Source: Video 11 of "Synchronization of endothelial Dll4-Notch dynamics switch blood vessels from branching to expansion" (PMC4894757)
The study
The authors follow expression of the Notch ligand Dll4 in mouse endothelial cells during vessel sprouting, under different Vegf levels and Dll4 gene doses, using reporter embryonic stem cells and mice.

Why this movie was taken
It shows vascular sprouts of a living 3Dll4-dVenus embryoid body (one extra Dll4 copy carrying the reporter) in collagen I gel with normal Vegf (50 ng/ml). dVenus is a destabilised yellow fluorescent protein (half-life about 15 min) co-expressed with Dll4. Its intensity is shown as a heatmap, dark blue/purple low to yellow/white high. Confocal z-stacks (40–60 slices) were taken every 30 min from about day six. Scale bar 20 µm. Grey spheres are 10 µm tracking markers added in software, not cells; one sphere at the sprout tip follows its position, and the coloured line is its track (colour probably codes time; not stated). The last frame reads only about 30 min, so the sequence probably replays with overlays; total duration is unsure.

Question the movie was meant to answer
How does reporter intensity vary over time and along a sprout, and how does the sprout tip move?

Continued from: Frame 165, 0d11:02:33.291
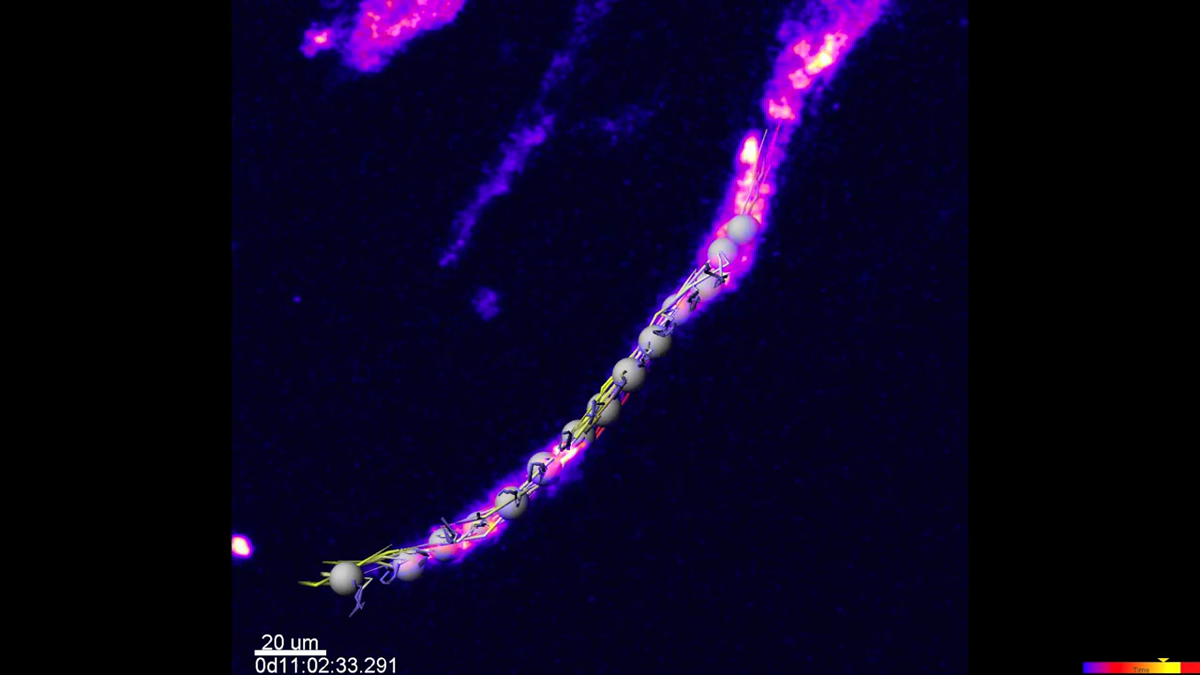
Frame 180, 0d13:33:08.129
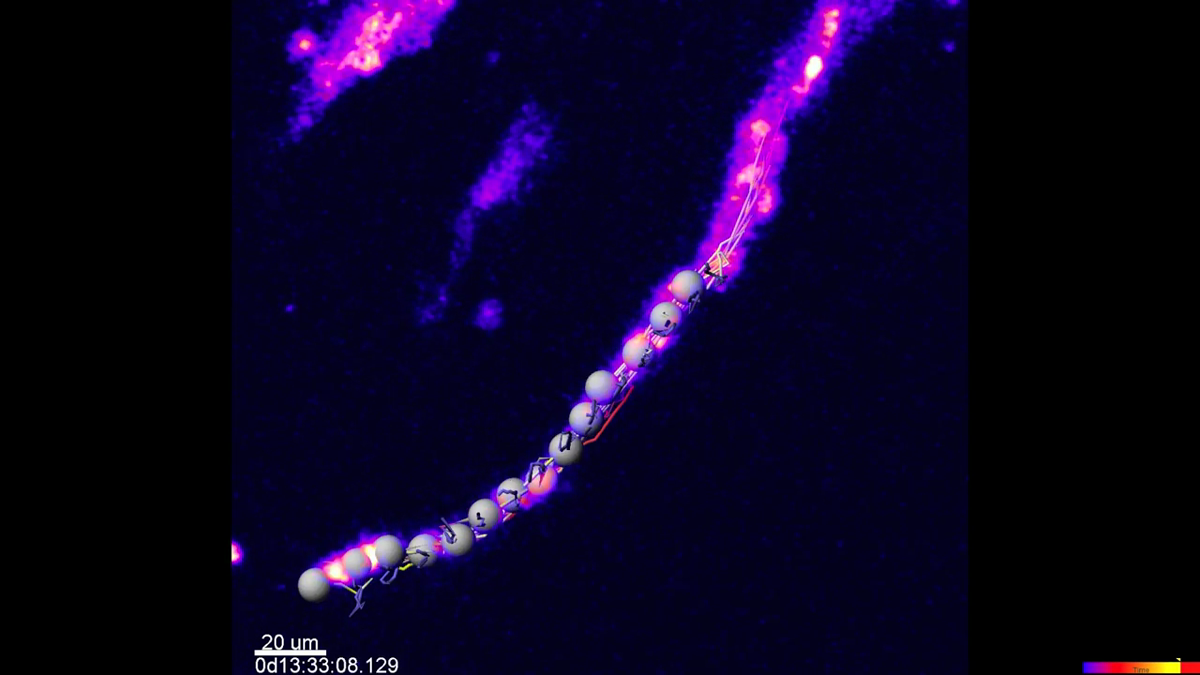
The leading endothelial cell advances by sending out a reporter-poor process that its brighter body later fills, so tip and body move out of step. The tip marker slips back about 7 µm by 11.5 h as the cell body closes most of the gap behind it. The tip then swings to one side, reporter right behind it at 12 h, before turning back and gaining about 18 µm by 13 h. It recoils some 5 µm by 13.5 h, leaving only about 10 µm net progress. Protrusion, body translocation and regripping of matrix probably alternate, with sideways swings as steering.

Strong frontal dVenus again coincides with recoil and compaction, so Dll4 induction is not required to explain it. The neighbour behaves similarly at low reporter: a faint process reaches ahead by 12 h, then fills by 13 h without extending further.

The rearmost marker jumps over 20 µm in the 13 h surge and slips back with the recoil, again moving with the tip and uncovering the trunk rather than following cells.

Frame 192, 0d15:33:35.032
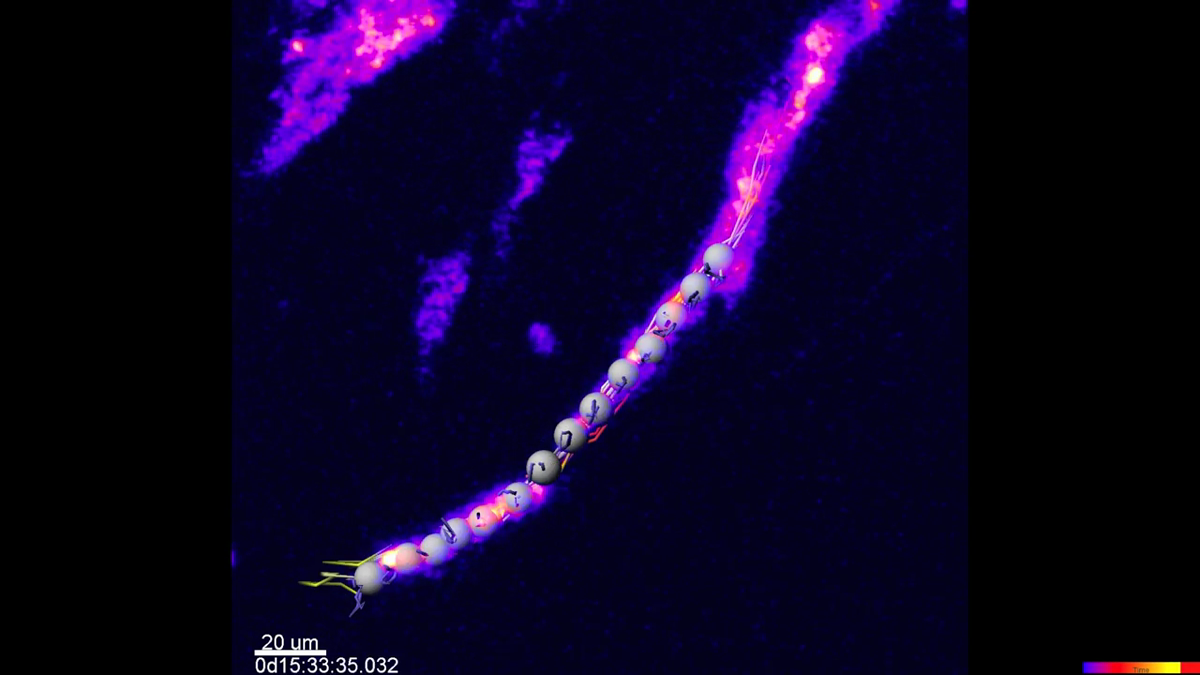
The tip cell's late retraction comes in steps, and the last one is mainly the collapse of a reporter-poor process onto a cell body that has already stopped. The tip marker recoils about 7 µm by 14 h, with dVenus at its most compact and bright, then re-extends roughly 5 µm by 14.5 h while the bright body lies some 20 µm behind. It holds until 15 h, then drops about 13 µm in 30 minutes, yet the brightest body barely moves. A weakly gripping protrusion probably releases while the cell body stays anchored. The tip marker therefore exaggerates how far the cell body retreats in that step.

The rearmost marker stays nearly still during this last recoil, so these positions follow the tip only loosely.

In the dim neighbour, reporter fills the forward process by 14.5 h through a narrow strand, and by 15 h that strand has faded to scattered spots. A side branch reaching toward a small separate spot also shortens. The forward part then sends out a new faint process. One stretched cell with a very thin, dim bridge and two separating cells both remain possible.

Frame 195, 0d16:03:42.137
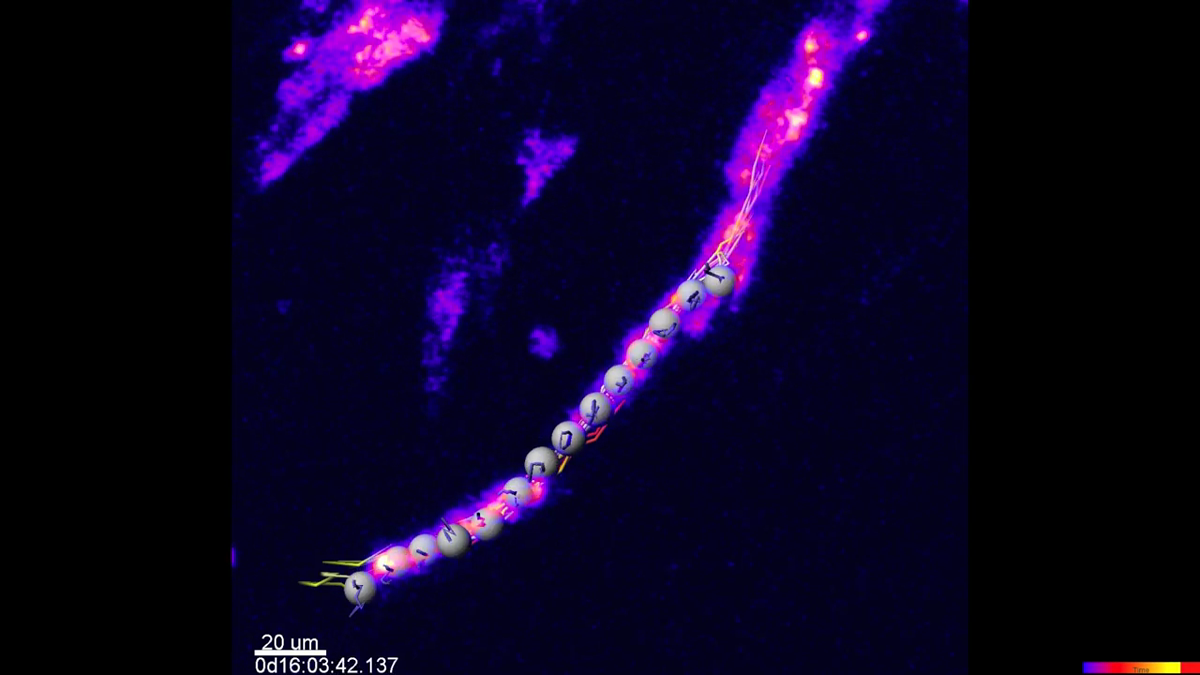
The sprout tip stops recoiling and makes a small new probe from an anchored cell body. The tip marker edges about 4 µm forward and to one side, while the brightest dVenus behind it hardly moves. This fits regained matrix grip and supports the earlier reading that the last recoil was mainly a released process, although so small a step could be placement error.

The trunk does not wait for the tip: its front slides about 12 µm forward beside the trailing cells, a waist forms behind it, and bright dVenus patches rearrange farther back. Cells probably keep moving along the shared path, and packing or overlap could account for the patches without Dll4 induction. The rearmost marker advances about 6 µm, matching neither tip nor trunk front.

In the dim neighbour, faint reporter again spans much of the gap as the forward body narrows and the rear part compacts, which strengthens the case for a lingering dim bridge. A nearby sprout extends a narrow, reporter-positive front, so movement continues locally while this tip pauses.

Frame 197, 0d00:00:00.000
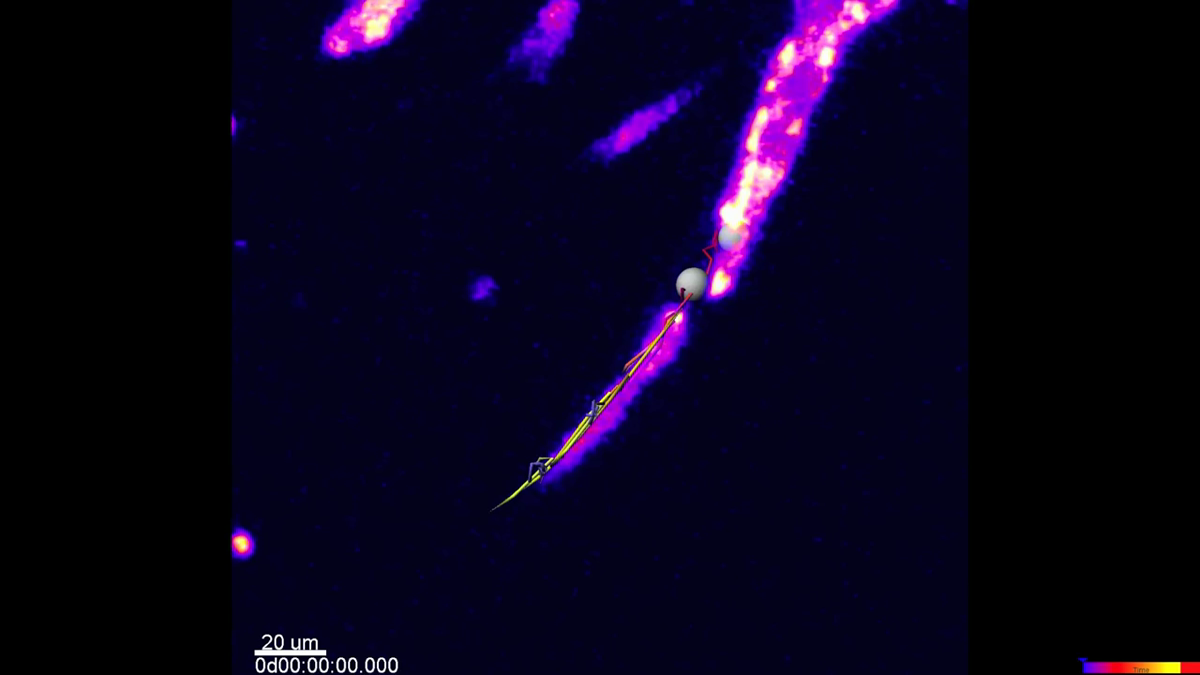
The biological clock has restarted again, so the sprout has not collapsed and trunk dVenus has not been re-induced: these are the same starting endothelial cells, now shown with only two of the earlier sampled positions.

Neither marker sits at the leading cell's front. One lies on the bright trunk end and the other about 18 µm ahead, in the reporter-poor gap; both coincide with members of the earlier row, about 66 and 83 µm behind the tip. Their tracks run along the leader's corridor and reach about 17 µm beyond its starting front, well short of the earlier tip tracks. They therefore probably sample the sprout at set distances behind the tip rather than follow cells, so their advance and zigzags mostly repeat the tip's own motion and are not evidence for follow-on migration.

The gap marker may lie on a low-Dll4 cell or a thin process, but a software sphere cannot prove that cytoplasm is there. Its value is to show how reporter passes a given position as brighter and dimmer cells move through it.

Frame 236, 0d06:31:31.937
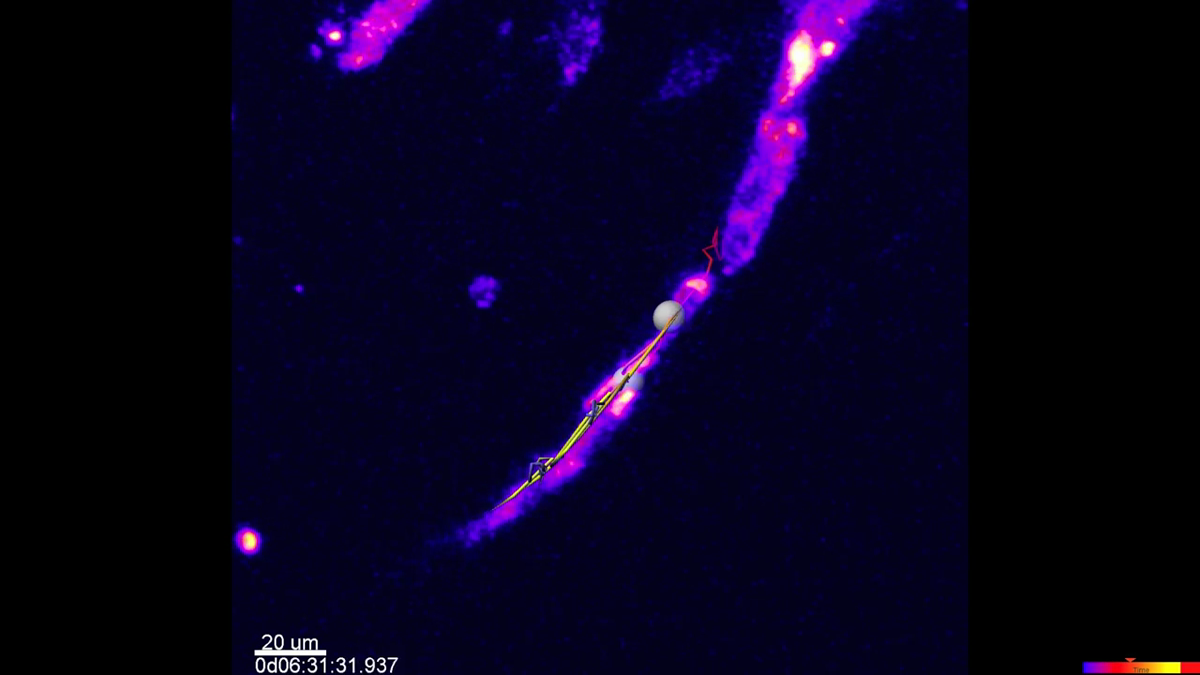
The following endothelial cell leaves the trunk front-first, stretching toward the leader rather than shifting as a rigid body. Until 4 h its front makes little net headway beside the trunk end while its dVenus stays strong. The front then pushes out nearly 20 µm by 5 h and about as far again by 6.5 h, whereas after 5 h the rear advances only several micrometres. The cell probably protrudes along the leader's matrix path before releasing its rear adhesions.

Both markers gain ground by 2 h, slip back, then jump about 21 µm after 5 h, broadly repeating the tip's rhythm, as expected of positions set from the tip. The gap marker passes from reporter-poor space onto the bright follower by 4 h as it slips back, so the change there is not Dll4 induction and the marker does not represent one low-Dll4 cell. The follower's own movement, seen in the reporter, is the evidence for serial migration.

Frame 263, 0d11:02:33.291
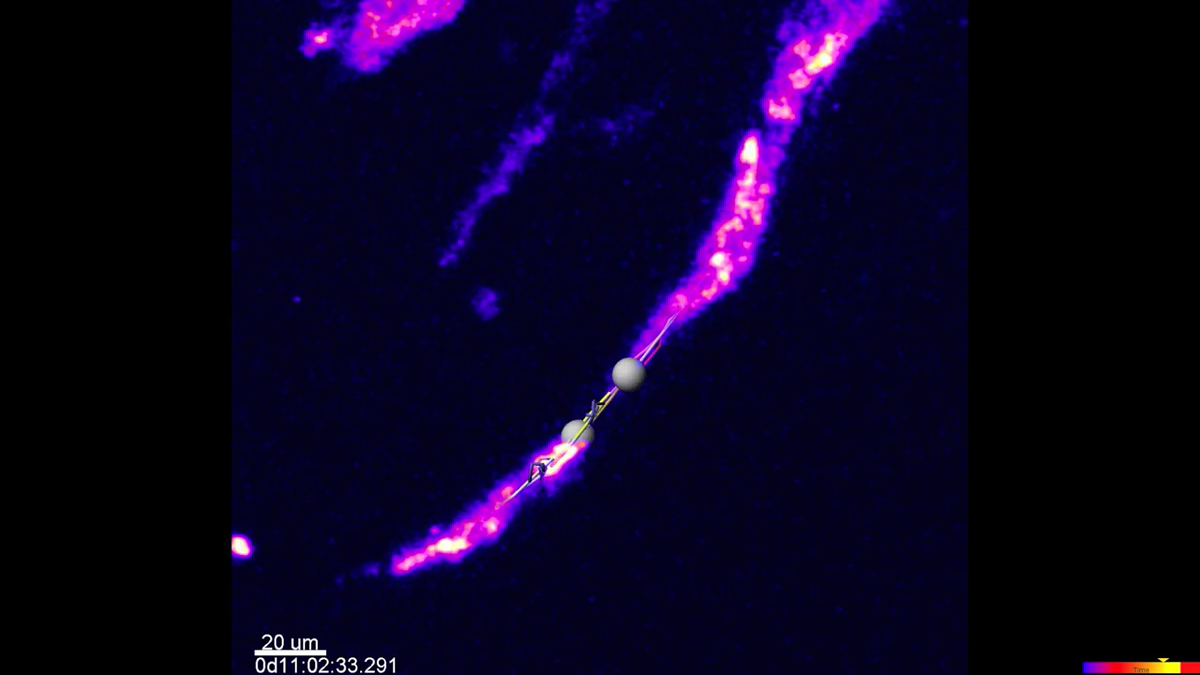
The leading endothelial pair draws in from both ends, then springs forward. Its rear keeps advancing until 10 h. Its front gains about 18 µm by 8 h, holds until 9.5 h and recoils about 17 µm in 30 minutes, shortening the pair to roughly 50 µm. The front then surges over 20 µm by 11 h as the rear creeps on. Contraction, loss of front grip and renewed protrusion would explain this sequence; isolated objects in the gel hardly move at that moment, so drift does not.

The bright dVenus core appears by 8.5 h, when the pair is only about a tenth shorter than at 8 h, and strong patches persist after re-extension. Given the 15-minute half-life, continued Dll4 expression is likely; compaction alone fits less well, though overlap could still contribute.

Both markers slide back about 20 µm from 8 to 10 h while the pair's rear and trunk front advance. The front marker's passage from the follower into the gap therefore does not report Dll4 loss.

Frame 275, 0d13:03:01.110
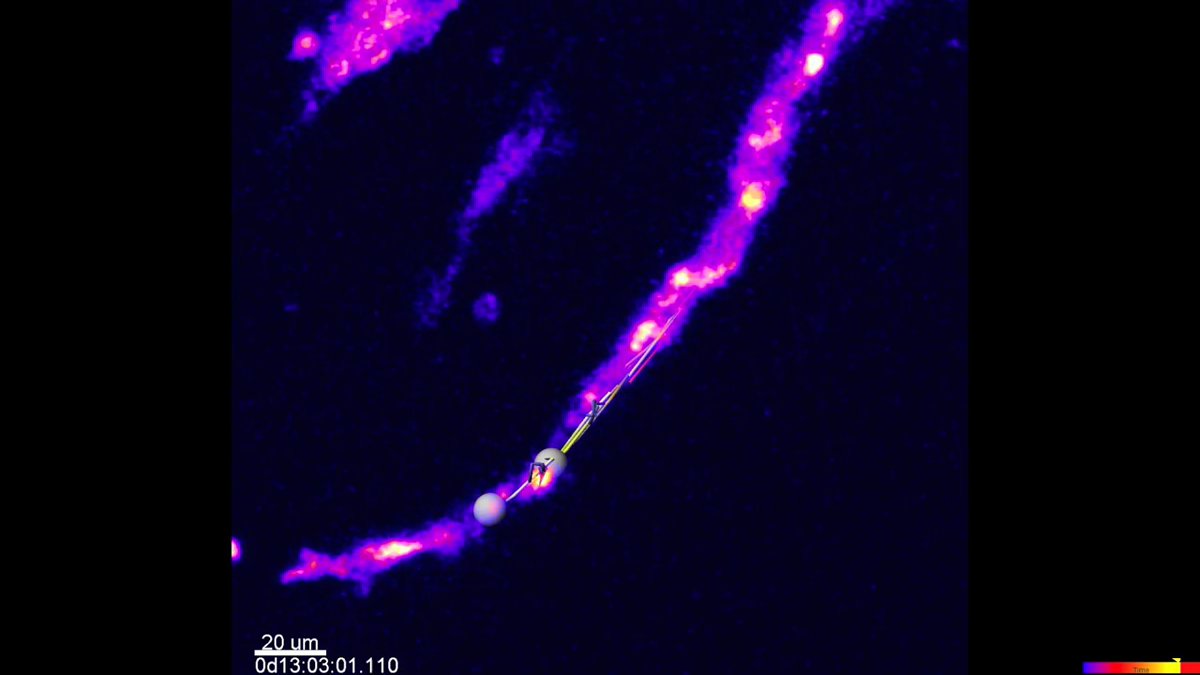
The leading pair stretches because its front surges while its rear becomes anchored. The rear creeps forward about 10 µm by 12 h, then holds. The front stalls until 11.5 h, then gains about 30 µm by 13 h, turning on the way. The pair lengthens from about 66 to 85 µm and thins, leaving a forked front body linked by a weak, narrow stretch to a compact, strongly dVenus-positive rear. One cell drawing out a gripping tail, or two cells beginning to separate, would both explain this. Thinning probably accounts for much of the mid-pair dimming, without requiring Dll4 loss.

Trailing cells advance about 20 µm and close up behind the rear, and the neck behind them fills, supporting follow-on migration.

Both markers gain about 9 µm by 11.5 h while the front stalls, so they repeat the tip's rhythm only loosely. They then jump 17 µm in the final surge, carrying the front marker off the bright rear into the dim stretch.

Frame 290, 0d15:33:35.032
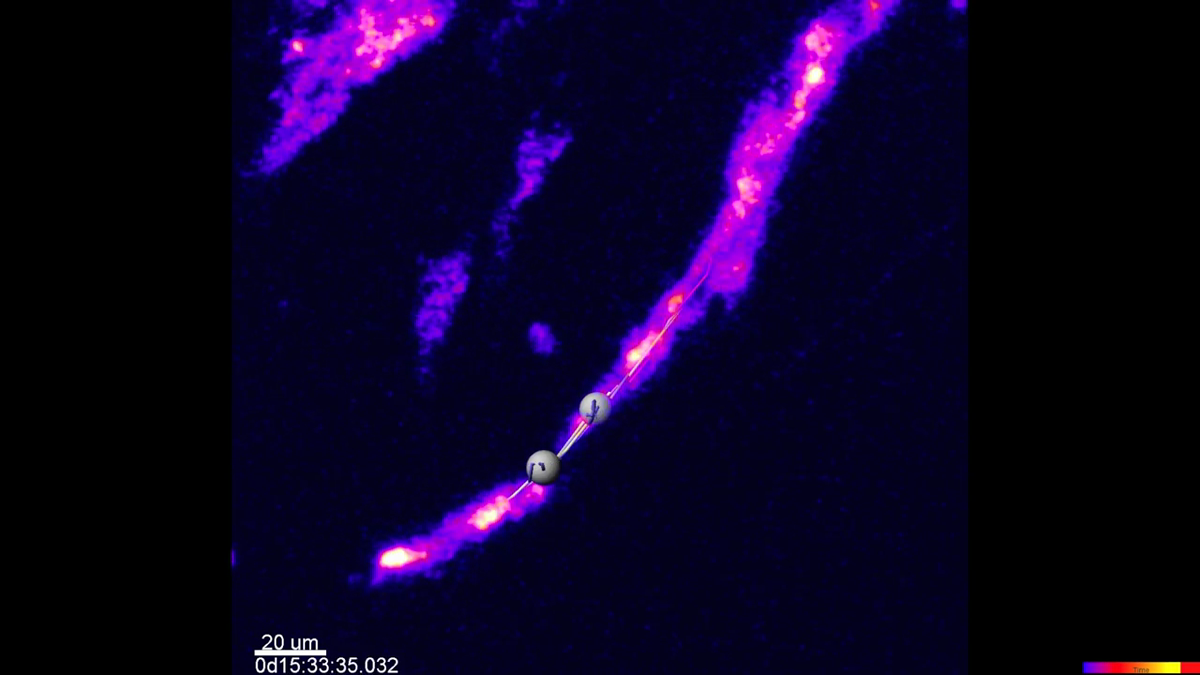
The leading pair recoils as a still-connected structure, which argues against the separation I considered at 13 h. Its rear stays anchored while the front drops back about 15 µm by 14 h, re-extends a little, then withdraws again by 15.5 h. The thin middle refills and regains dVenus, beginning at 14–14.5 h, while the front is re-extending. Shortening alone therefore does not explain the refilling; cytoplasm flowing into the link or continued Dll4 expression is more likely. One stretched cell and two coupled cells both remain possible.

In the last half hour the foremost bright spot disappears while the body just behind it hardly moves, consistent with a protrusion collapsing onto an anchored body. Trailing cells advance only 5–8 µm and begin to overlap the trunk end, so follow-on movement slows with the leader. Another sprout gains about 20 µm, so the stall is local.

Both markers slip back about 22 µm by 14 h, then barely follow the final recoil. The front marker now borders the pair's rear and the other the trailing tip, so signal changes there largely reflect position.

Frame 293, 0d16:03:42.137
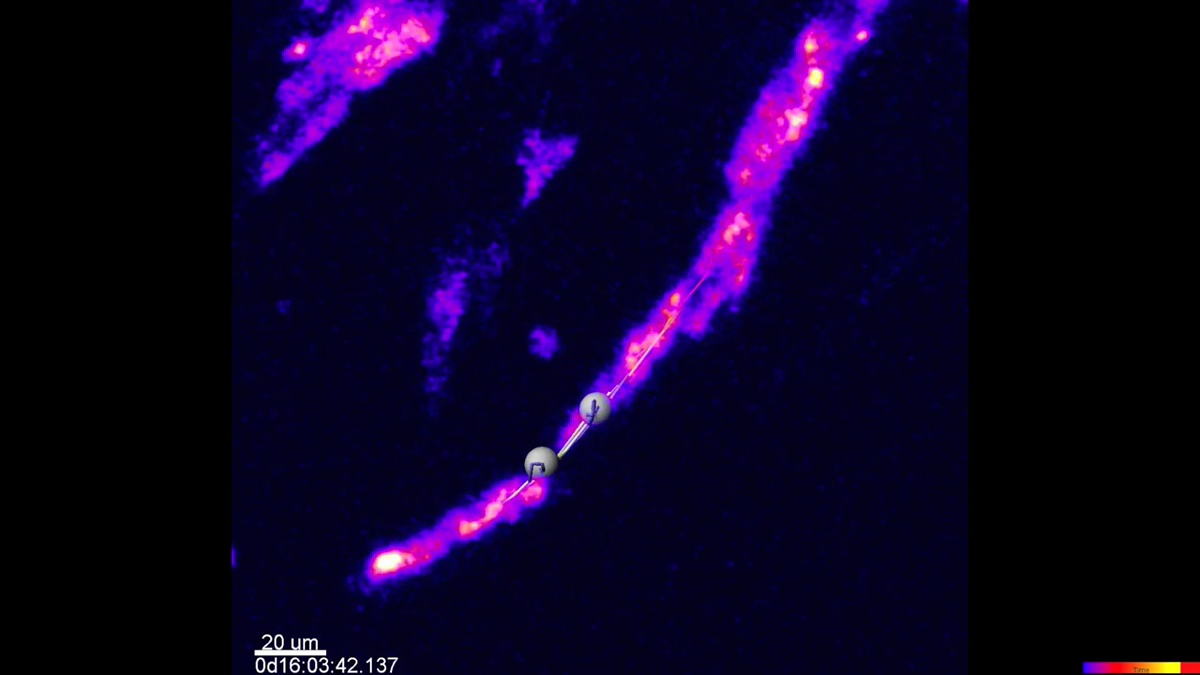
A follower endothelial cell at the trunk front advances while the leading pair holds its place. The trunk front slides about 12 µm alongside the trailing cells, and the bright dVenus patch behind it shifts forward by a similar distance as a waist opens at its rear. This suggests that a cell body is moving and carrying its reporter with it, so I gave packing and Dll4 induction too much weight in explaining this brightening.

The pair's front edges forward only 2–3 µm. The pair's mid-region peak and the trailing cells' peak both soften into weaker bands, while the leader's front stays bright. Thirty minutes is about two dVenus half-lives, so a partial fall in Dll4 expression could cause this, as could spreading cytoplasm. Bright trunk patches argue against a uniform dimming.

Both markers hardly move during the trunk cell's slide, confirming that they do not track it; follow-on migration rests on the reporter itself, not the tracks.

